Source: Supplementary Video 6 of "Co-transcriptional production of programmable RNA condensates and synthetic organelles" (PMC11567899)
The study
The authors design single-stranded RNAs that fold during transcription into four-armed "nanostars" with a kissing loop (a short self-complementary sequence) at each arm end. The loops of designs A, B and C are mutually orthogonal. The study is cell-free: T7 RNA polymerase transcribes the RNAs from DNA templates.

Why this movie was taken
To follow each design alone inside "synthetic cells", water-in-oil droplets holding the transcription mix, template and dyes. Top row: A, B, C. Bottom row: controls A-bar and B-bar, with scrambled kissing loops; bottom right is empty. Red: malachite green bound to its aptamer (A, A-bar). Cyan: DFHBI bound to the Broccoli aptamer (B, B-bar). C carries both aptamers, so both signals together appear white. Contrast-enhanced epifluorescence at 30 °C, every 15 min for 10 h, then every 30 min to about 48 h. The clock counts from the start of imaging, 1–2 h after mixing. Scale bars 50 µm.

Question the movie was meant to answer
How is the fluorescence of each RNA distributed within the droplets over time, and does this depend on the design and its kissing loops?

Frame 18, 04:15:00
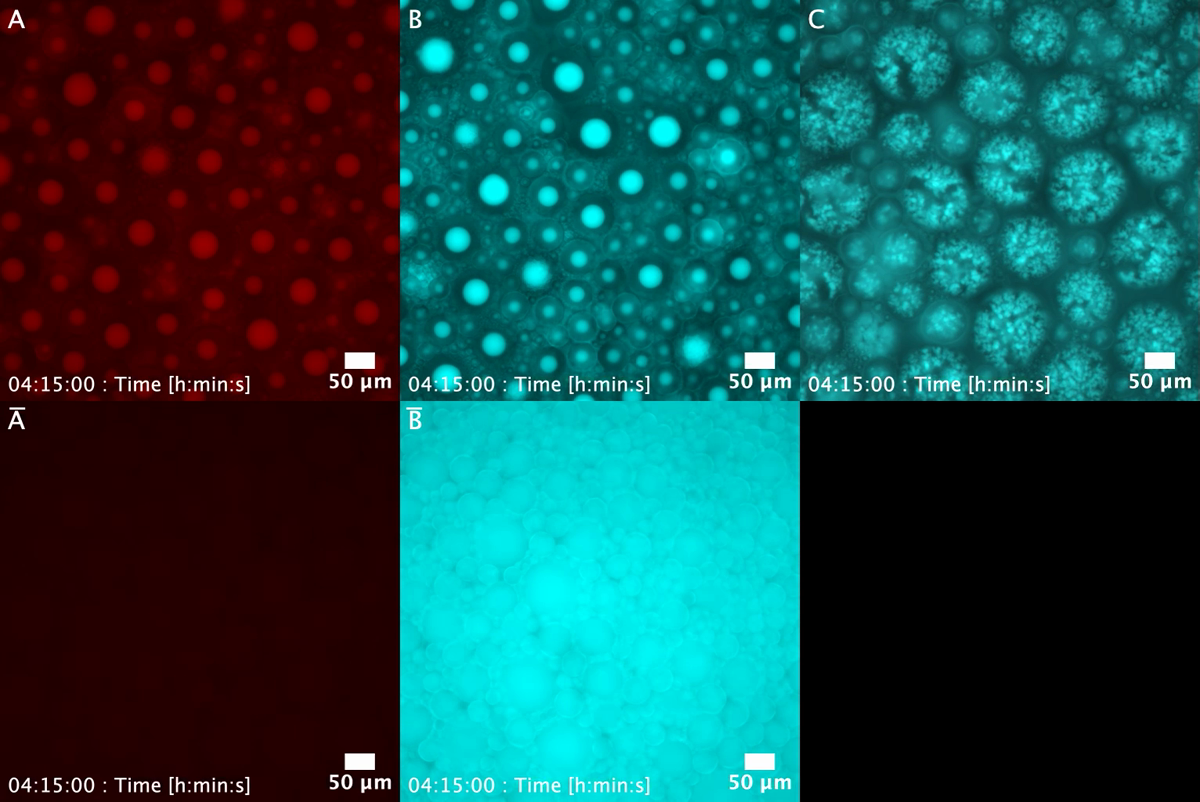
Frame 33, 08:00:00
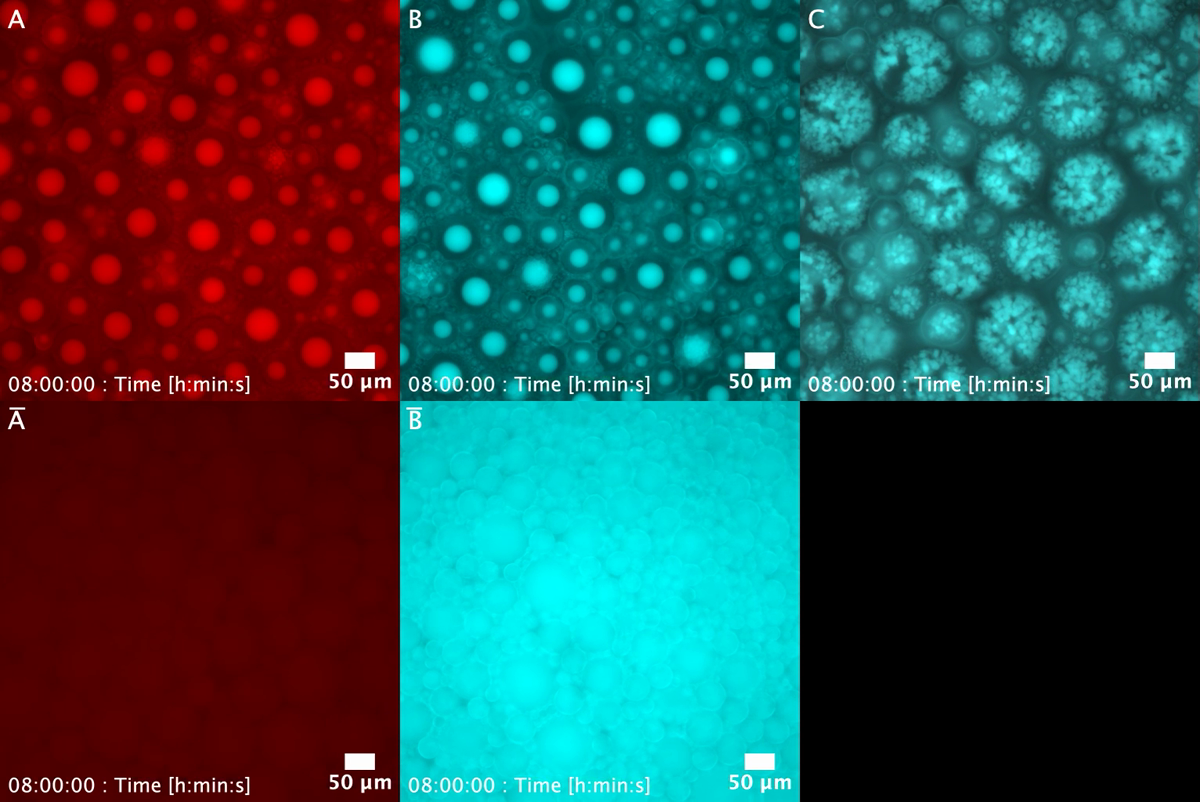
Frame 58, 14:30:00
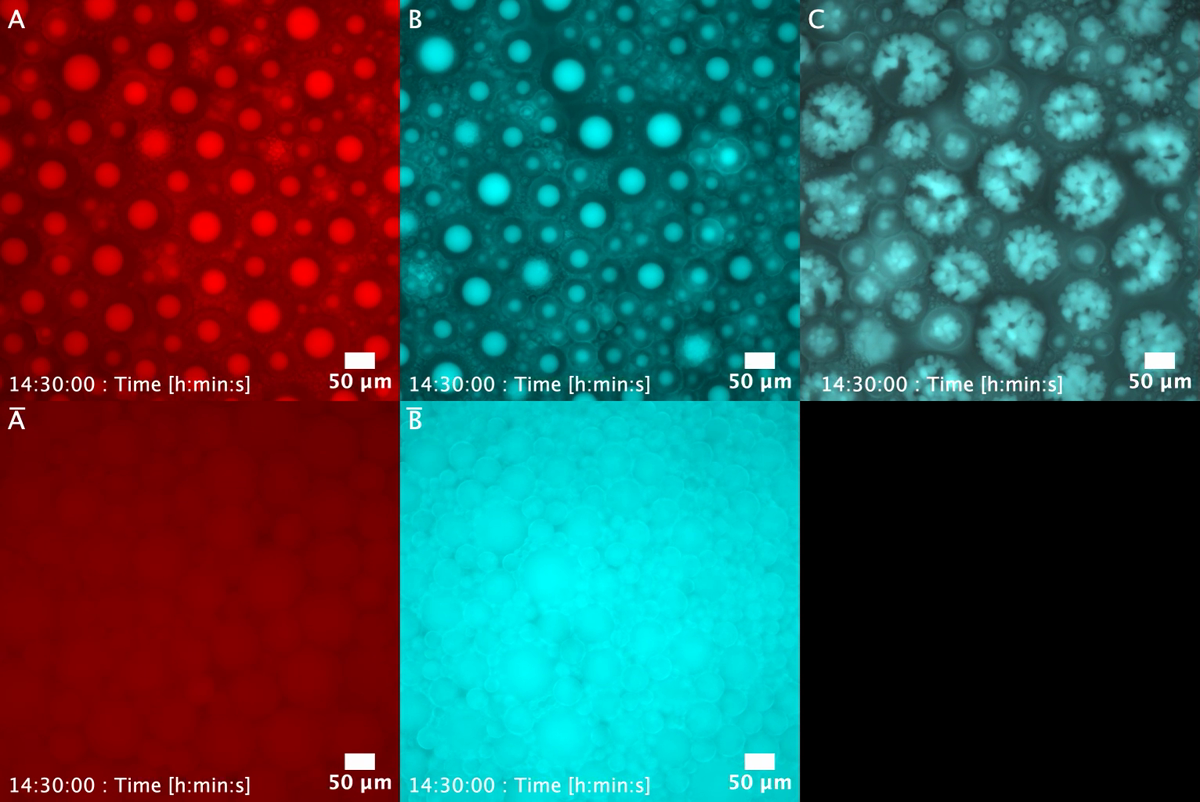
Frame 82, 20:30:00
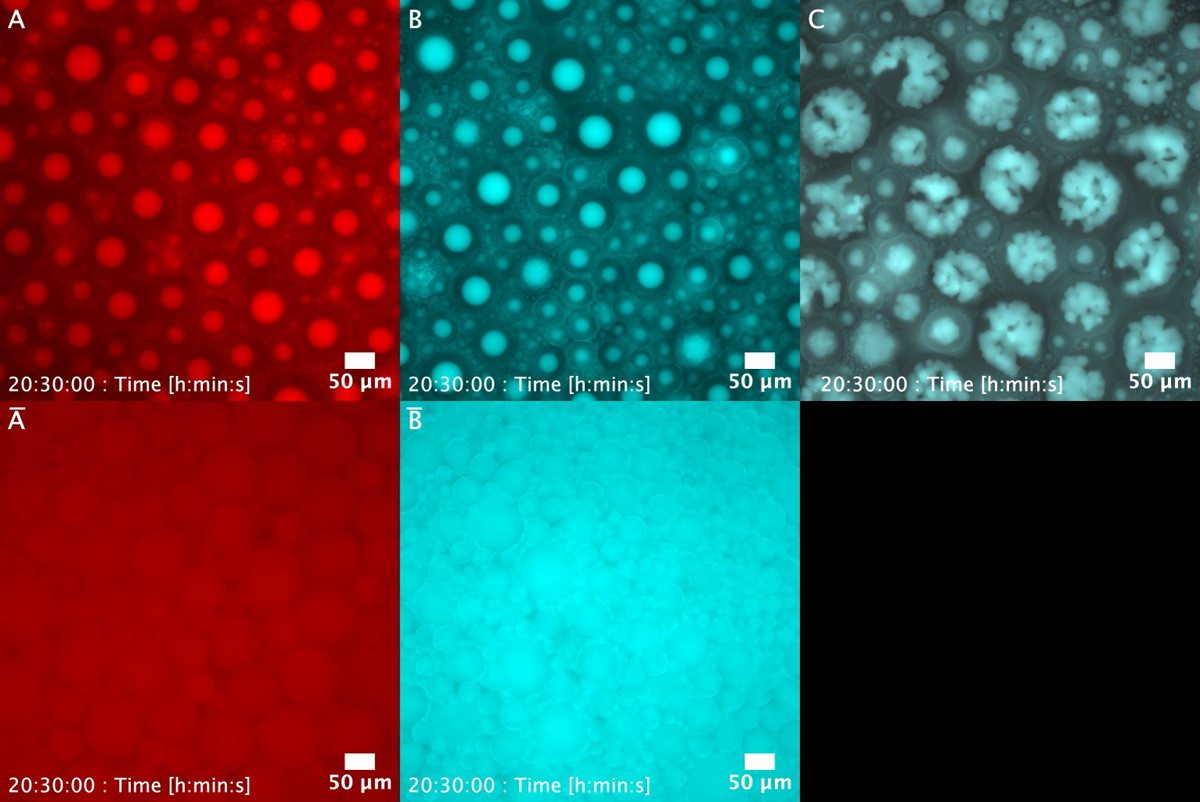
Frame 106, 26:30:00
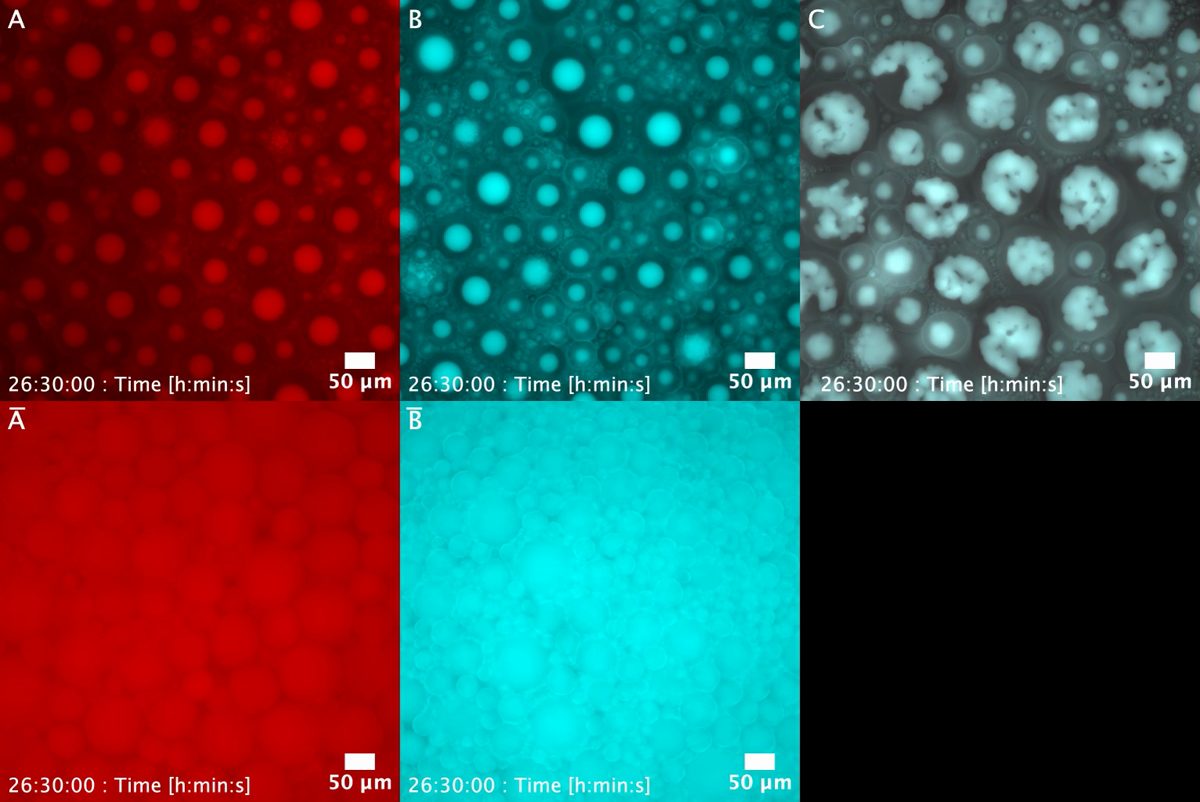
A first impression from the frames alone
C's final crescents and notches descend from clefts opened in the first hours, as if the young network tears and then contracts. Seen: dark clefts are present in several C networks between 01:30 and 08:00. The same sites become open notches by about 14:30 and remain as the concavities of crescents at 48:30, while small pores and fine branches disappear and the covered area falls. Known: when the RNA-rich phase relaxes much more slowly than the solution around it, viscoelastic phase separation can give a sample-spanning network that shrinks, expels solvent and ruptures. Inference: C may follow that route, so its shape two days later would keep a memory of where the network broke while transcription was still feeding it. This goes beyond slow rounding by surface tension, because viscous flow alone need not open clefts or reduce area. Rotation or vertical slumping could mimic some of it.

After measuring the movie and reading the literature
Young RNA gel opens tears, then shrinks
A network of artificial RNA opens tears while it is still being made and only later shrinks, and in some droplets the notches left two days later trace back to these early openings.

Two things limit the first reader's claim. The match between early clefts and final notches is weaker than it looks: of 17 followed bodies 8 end concave, and the notch direction was clearly dark in 4 of 8 at 2.75 h and 6 of 8 at 8 h. Leaving out two bodies near the panel edge, the pooled test gives p 0.081 at 1.5 h, 0.032 at 2.75 h and 0.0009 at 8 h. And nothing here measures volume, so solvent expulsion is untested.

What is seen is still clear. In the upper-left droplet a slit appears near frame 5, widens and becomes the bay of the crescent, continuous frame by frame, although its direction shifts by about 60 degrees. Of three early clefts examined, two dimmed from about 0.85 to 0.5 of the droplet median in view; the third was already a gap. The order is as proposed: the network envelope is flat (0.97 to 1.01 of its 8 h value) while clefts open, and falls to 0.67 afterwards, in 16 of 16 bodies.

The best support is C in bulk, in another movie. A fine, even network develops tears at about 2-4 h that grow into the large holes at 48 h. Three tear sites, chosen because they opened, had ordinary RNA density at first, and their flanks moved about 20 px apart by frame 18. This happens while RNA fluorescence is rising.

Tracked material in bulk C contracts by about 10% in area by frame 18 while the field as a whole hardly changes. But the same measure gives 4% for liquid design A and 2% for B, so ordinary coarsening supplies part of the signal. By eye, A, B and the mixed systems in three other movies do not tear this way.

I infer that a slow network under tension from its own contraction gives way at weak places. Surface tension acting on a porous gel could supply that tension; fine pores do close. The reader's statement that viscous flow cannot open clefts is therefore wrong, and viscoelastic volume shrinkage is one option, not a finding.

The paper shows the bulk hole in Fig. 1b and S5 and calls it slow coarsening. It reports one sphere per droplet, which is not yet true of 8 of 17 bodies here. Rupture at weak parts is known from simulations of network-forming phase separation (PMC7875975). I call this a new case of a known kind, from one field per condition.

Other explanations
(1) Constrained viscous sintering: capillary shrinkage of a porous slow liquid tears it, with no volume loss by the dense phase. About 50% as the driver of the contraction; not separable. For: covered/hull rises 0.76 to 0.955; bulk coverage rises 0.39 to 0.59 while holes open; A and B also give some contraction signal. The reader's argument that viscous flow cannot open clefts or reduce area is wrong. Against: none measured.
(2) Gaps of initial assembly that persist, with no tearing: about 30% as the main source of droplet notches, about 10% in bulk. For: bow droplet (1 of 3), slight sparseness of future holes. Against: 3 of 3 bulk sites and 2 of 3 droplet clefts were filled or near-filled first.
(3) Body rotation, slumping or focus: about 20% as a contributor in droplets. For: early and final directions differ by 35-61 degrees in 4 of 8, all in the same sense. Against: rotation does not create an opening; the crescent slit is continuous. Thickening in z may explain part of the area fall.
(4) Sinking or external pulling in bulk: about 15%. The paper invokes condensates sinking in bulk, and several slits are near horizontal. Against: affine strain of the field is near 0 in y and slightly compressive in x.
(5) Water loss from droplets: about 5%. Rim about constant by eye.

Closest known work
Nearest opened: PMC7875975 (passages), simulations of network-forming phase separation: stress from interfacial tension concentrates on weak parts, which rupture, then the network relaxes. Same class of mechanism. Left as new: an RNA network made by transcription, tears seen during synthesis, and a partial link to final shape inside droplets.
PMC11289419 (passages): RNA nanostars form a slowly fusing network during transcription, no FRAP recovery; no rupture in the passages returned.
PMC11567899 (source): slow coarsening of C; no rupture described.
PMC11879876, PMC8641940, PMC13327248, PMC11191694, PMC13680278: search openings only, not opened; the openings do not mention tearing. Viscoelastic phase separation in general is established knowledge.

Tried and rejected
Direction memory before 3 h as a firm result: withdrawn, since p rises to 0.081 at f7 and 0.032 at f12 without the two bodies near the panel edge. Contraction strain as specific to C: weakened by the A and B controls. Integrated green as a measure of RNA amount or volume: it rises 27% after f33, whereas the plate-reader signal is flat then falls (S31), so it is affected by shape, focus or background. Flow in droplets shows -19 to -34% median contraction at f18 but almost no opening (0-2% of area), so it misses the clefts and is not used as proof. Global stretch in bulk: not supported. Pure drift: corrected.

